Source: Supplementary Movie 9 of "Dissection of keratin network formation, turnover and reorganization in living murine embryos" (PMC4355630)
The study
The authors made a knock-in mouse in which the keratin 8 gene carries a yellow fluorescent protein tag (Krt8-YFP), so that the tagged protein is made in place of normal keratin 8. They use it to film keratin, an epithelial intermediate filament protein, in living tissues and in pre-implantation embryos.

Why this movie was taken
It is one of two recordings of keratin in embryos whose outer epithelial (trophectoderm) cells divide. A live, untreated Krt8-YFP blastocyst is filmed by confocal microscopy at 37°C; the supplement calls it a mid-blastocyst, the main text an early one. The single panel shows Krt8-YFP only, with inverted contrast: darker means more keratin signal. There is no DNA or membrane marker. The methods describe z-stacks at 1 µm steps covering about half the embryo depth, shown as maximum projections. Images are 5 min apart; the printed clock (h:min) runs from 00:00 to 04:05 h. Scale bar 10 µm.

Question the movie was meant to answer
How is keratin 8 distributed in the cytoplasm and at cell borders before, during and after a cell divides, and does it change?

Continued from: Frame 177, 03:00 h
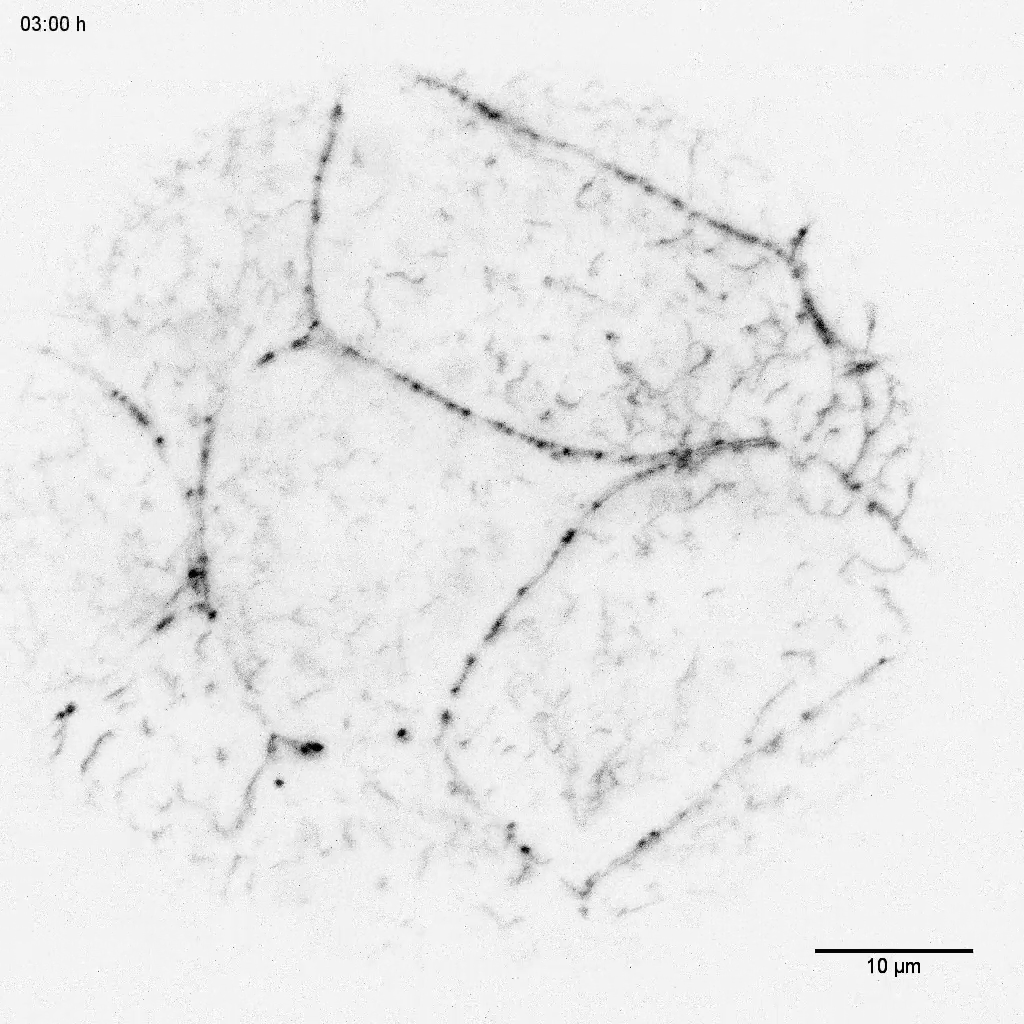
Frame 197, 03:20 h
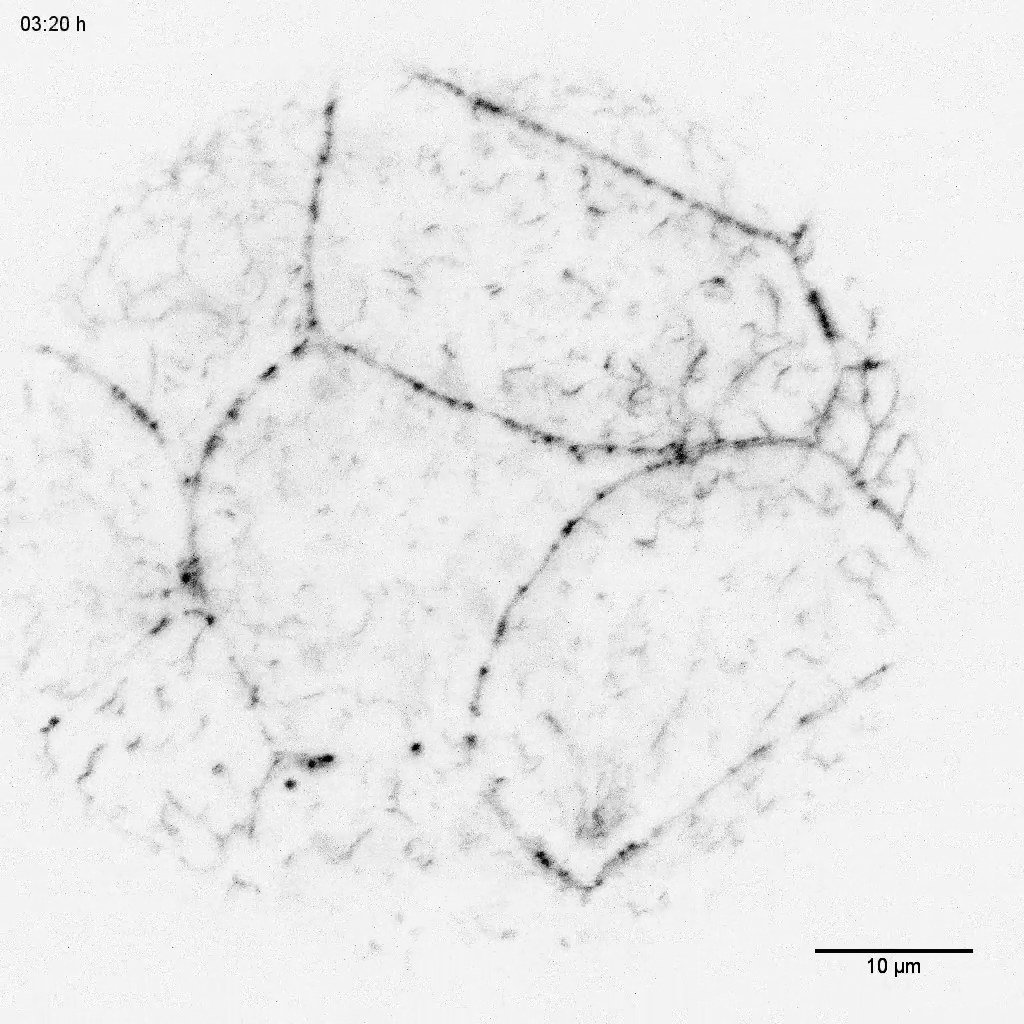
The right daughter is consolidating its new edge with the upper left neighbour. The keratin-poor gap of roughly 4-5 µm along its notch flank narrows step by step and by 03:20 h the flank is one smooth, beaded arc. No clearly new beads appear: the bead that docked on the flank climbs it, those beside the upper junction slide down, and a thin keratin line bridges the rest. Total keratin along the flank rises by about a fifth to a quarter, so some is probably added, though a flank tilting into view could contribute. The seam between the daughters lengthens again by about 1 µm, so the shortening at 03:00 was not steady contraction. At its lower end, short filaments radiate from the bead cluster into the left daughter, consistent with network regrowth around junctions. The right daughter's interior keeps short filaments but no denser mesh.

The lower end of its right border shifts about 1.6 µm outward, only partly with nearby drift. Beyond it, the lower right neighbour gathers filaments into a dense tuft at its lower corner, while keratin there thickens along the borders. The faded border between the right-hand neighbours is continuous again, so its earlier fading was temporary rather than lasting loss.

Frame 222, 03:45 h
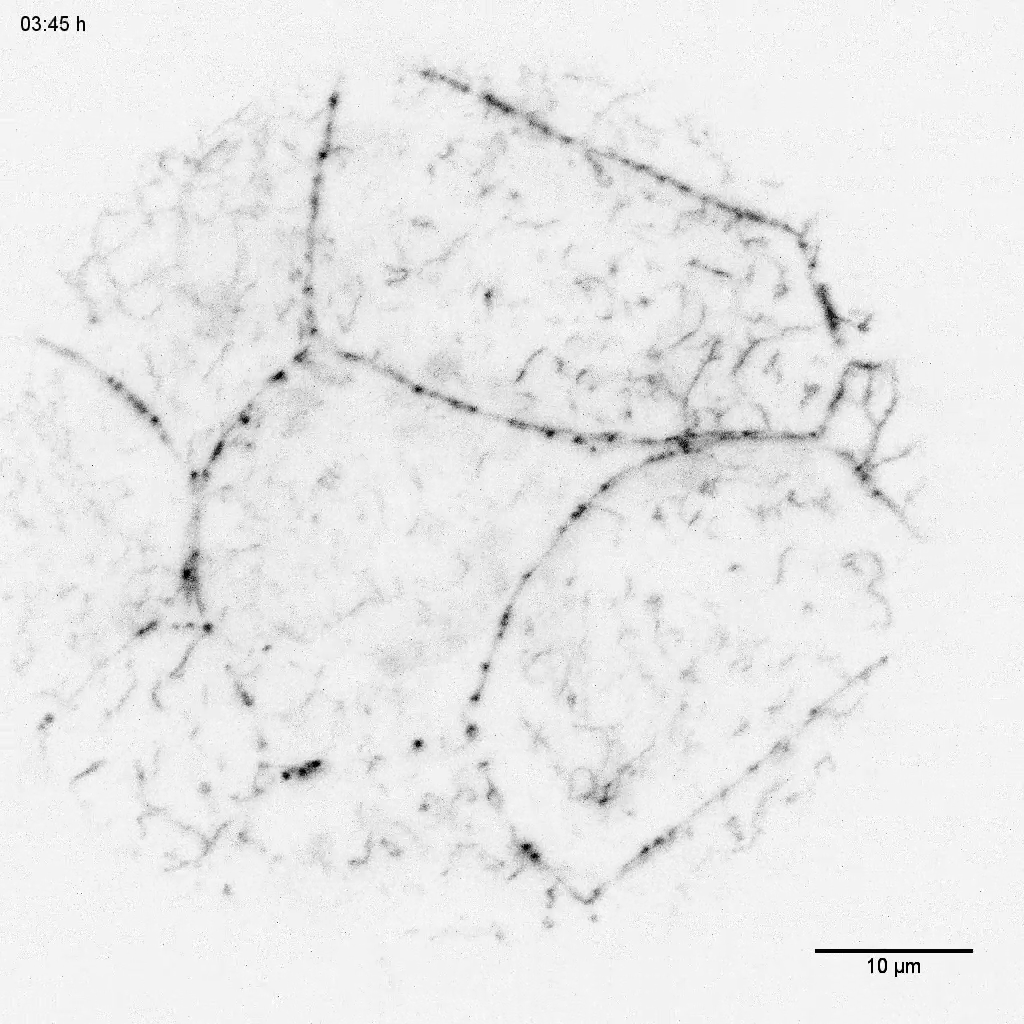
The daughters hold their outlines for now, and keratin remodelling continues mostly at their contacts. The right daughter's outline barely changes and the seam stays about 6 µm long, so residual contraction is probably small. At the seam's lower end, the radiating filaments thin out, so that regrowth was partly temporary. Just below, the beads that have marked the lower notch since furrowing flatten from an inverted V into a nearly straight row, as the left daughter's lower edge evens out. On the bottom border, a separate bead comes close to the nearby cluster in one line, perhaps consolidation of keratin or its anchoring sites, perhaps only a passing approach. The right daughter's interior keeps short, fine filaments at about its pre-mitotic density; what it lacks, over two hours after furrowing began, is the richer network its upper right neighbour has built meanwhile.

In the lower right neighbour, the brush-like tuft shrinks to a compact knot that moves about 1.5 µm inward, mainly between 03:25 and 03:35 h, while straight strands give way to curlier pieces. Released tension or cytoskeletal transport could explain this; the tuft was therefore a transient arrangement.

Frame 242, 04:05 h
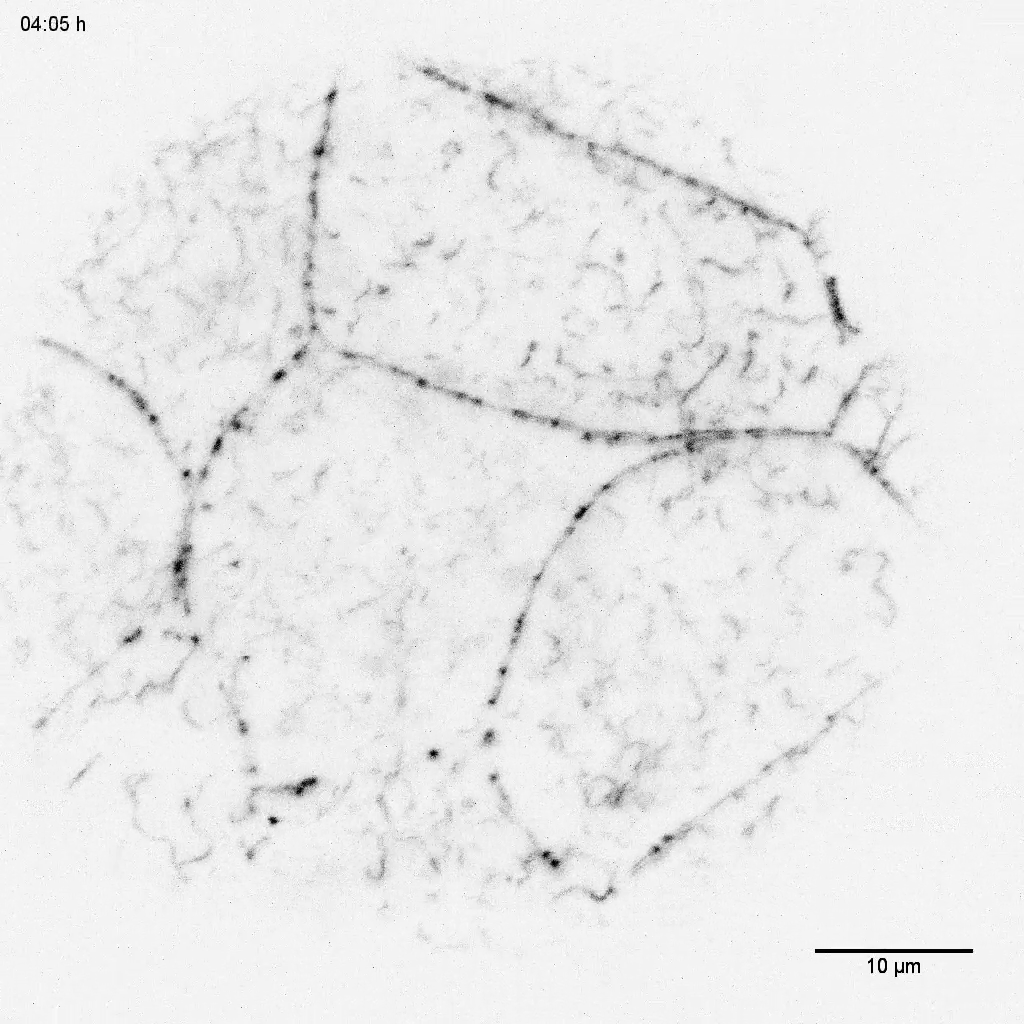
The right daughter resumes modest spreading after its pause. Its right border moves about 1 µm outward, its lower junction with the left daughter shifts left and down, and its bottom bead cluster descends by about 1.2 µm. These changes are gradual, and opposite edges separate, so drift alone cannot explain them; continued flattening could.

The seam's cluster separates from the junction below it, from about 3.6 to 4.9 µm, so this contact is still being remodelled. One bead leaves the bottom cluster at 03:50 h and ends nearly 3 µm away, so their approach was passing; it may be following the lower neighbours' border.

Short filaments are slightly more frequent in the right daughter, perhaps partly from flattening, while the lower right neighbour's knot loosens. Across this division, border beads stayed in place while the links between them faded and returned. Distinct cytoplasmic filaments gave way to a diffuse haze that peaked just before furrowing and then cleared, and the right daughter ends with about as many short filaments per area as its mother had at the start. Its non-dividing upper right neighbour has meanwhile about doubled its own. Abscission was never resolved.

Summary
The trophectoderm divides without opening its sheet: keratin beads persist at the borders while the dividing cell's cytoplasmic filaments break up into a diffuse pool and then re-form. At 00:00 h the cells carry short, wavy keratin pieces and beaded borders, probably anchored at desmosomes, since border dots in this mouse line coincide with desmosome markers (PMC9751397). Filaments in the largest cell thin out from the start, and from about 00:20 h it draws in its outline. By 00:40-00:55 h its interior is mostly haze, which keeps rising to about three times its early level at 01:15 h, while its right-hand neighbours keep filaments and a low background. Contraction slows until about 01:10 h, then speeds up into a furrow at about 01:25 h, which makes the earlier shape change most likely mitotic rounding. The waist narrows to about 5 µm by 01:35 h and under 3 µm by 01:45 h. As it closes, haze clears from the right half and short filaments return. The right daughter then spreads back into the sheet, probably as cortical tension falls, while the daughters' shared contact is remodelled. Neighbours fill the space and later yield some of it. Abscission was never resolved.

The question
The movie answers this for one division. At the borders, Krt8-YFP beads remain before (00:00 h), during rounding (00:40 h), during furrowing (01:25-01:45 h) and afterwards (02:40-04:05 h), though they crowd, spread and rearrange. The fainter keratin between beads does change: on the upper border it halves by 00:55 h, and along the right-hand borders it fades during rounding and largely recovers by about 02:00-02:50 h, while a distant border loses little. In the cytoplasm, filaments give way to haze that rises at the onset of mitosis and falls at its end, lingering longest around the bridge. Short filaments reappear in the right half by 01:25-01:35 h and stay near their 00:00 h density, though sparser than in the upper right neighbour, which roughly doubles its own. Whether the haze is soluble subunits, tiny particles or unresolved filaments remains open. Mitotic stages, desmosomes and the final separation are not labelled, and the left daughter is only partly in view.

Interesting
First, beads stay while the links between them fade and return, which suggests that anchored keratin and connecting filaments are controlled separately in mitosis. I am moderately sure, since borders of a rounding cell also tilt. Later, the right daughter's keratin-poor flank becomes a continuous arc between about 03:00 and 03:20 h, mostly by beads re-spacing, with a modest gain in signal. Imaging tagged desmoplakin and photoconvertible keratin could show what stays and where new keratin comes from.

Second, the keratin rows behind the retracting tip (00:40 and 01:45 h) lie about 1 µm apart, too far to be the two faces of one desmosome. A thin tongue of the dividing cell may persist between its neighbours and guide re-spreading, or their contact may be tilted, so my earlier view that the neighbours were simply joined there is uncertain. Mosaic membrane labelling would decide.

Third, the lower right neighbour builds a keratin tuft by 03:20 h that compacts by 03:45 h. Strain from the division may trigger this, but my confidence is low because ordinary remodelling could do the same. Filming non-dividing regions and cutting borders by laser would test it.

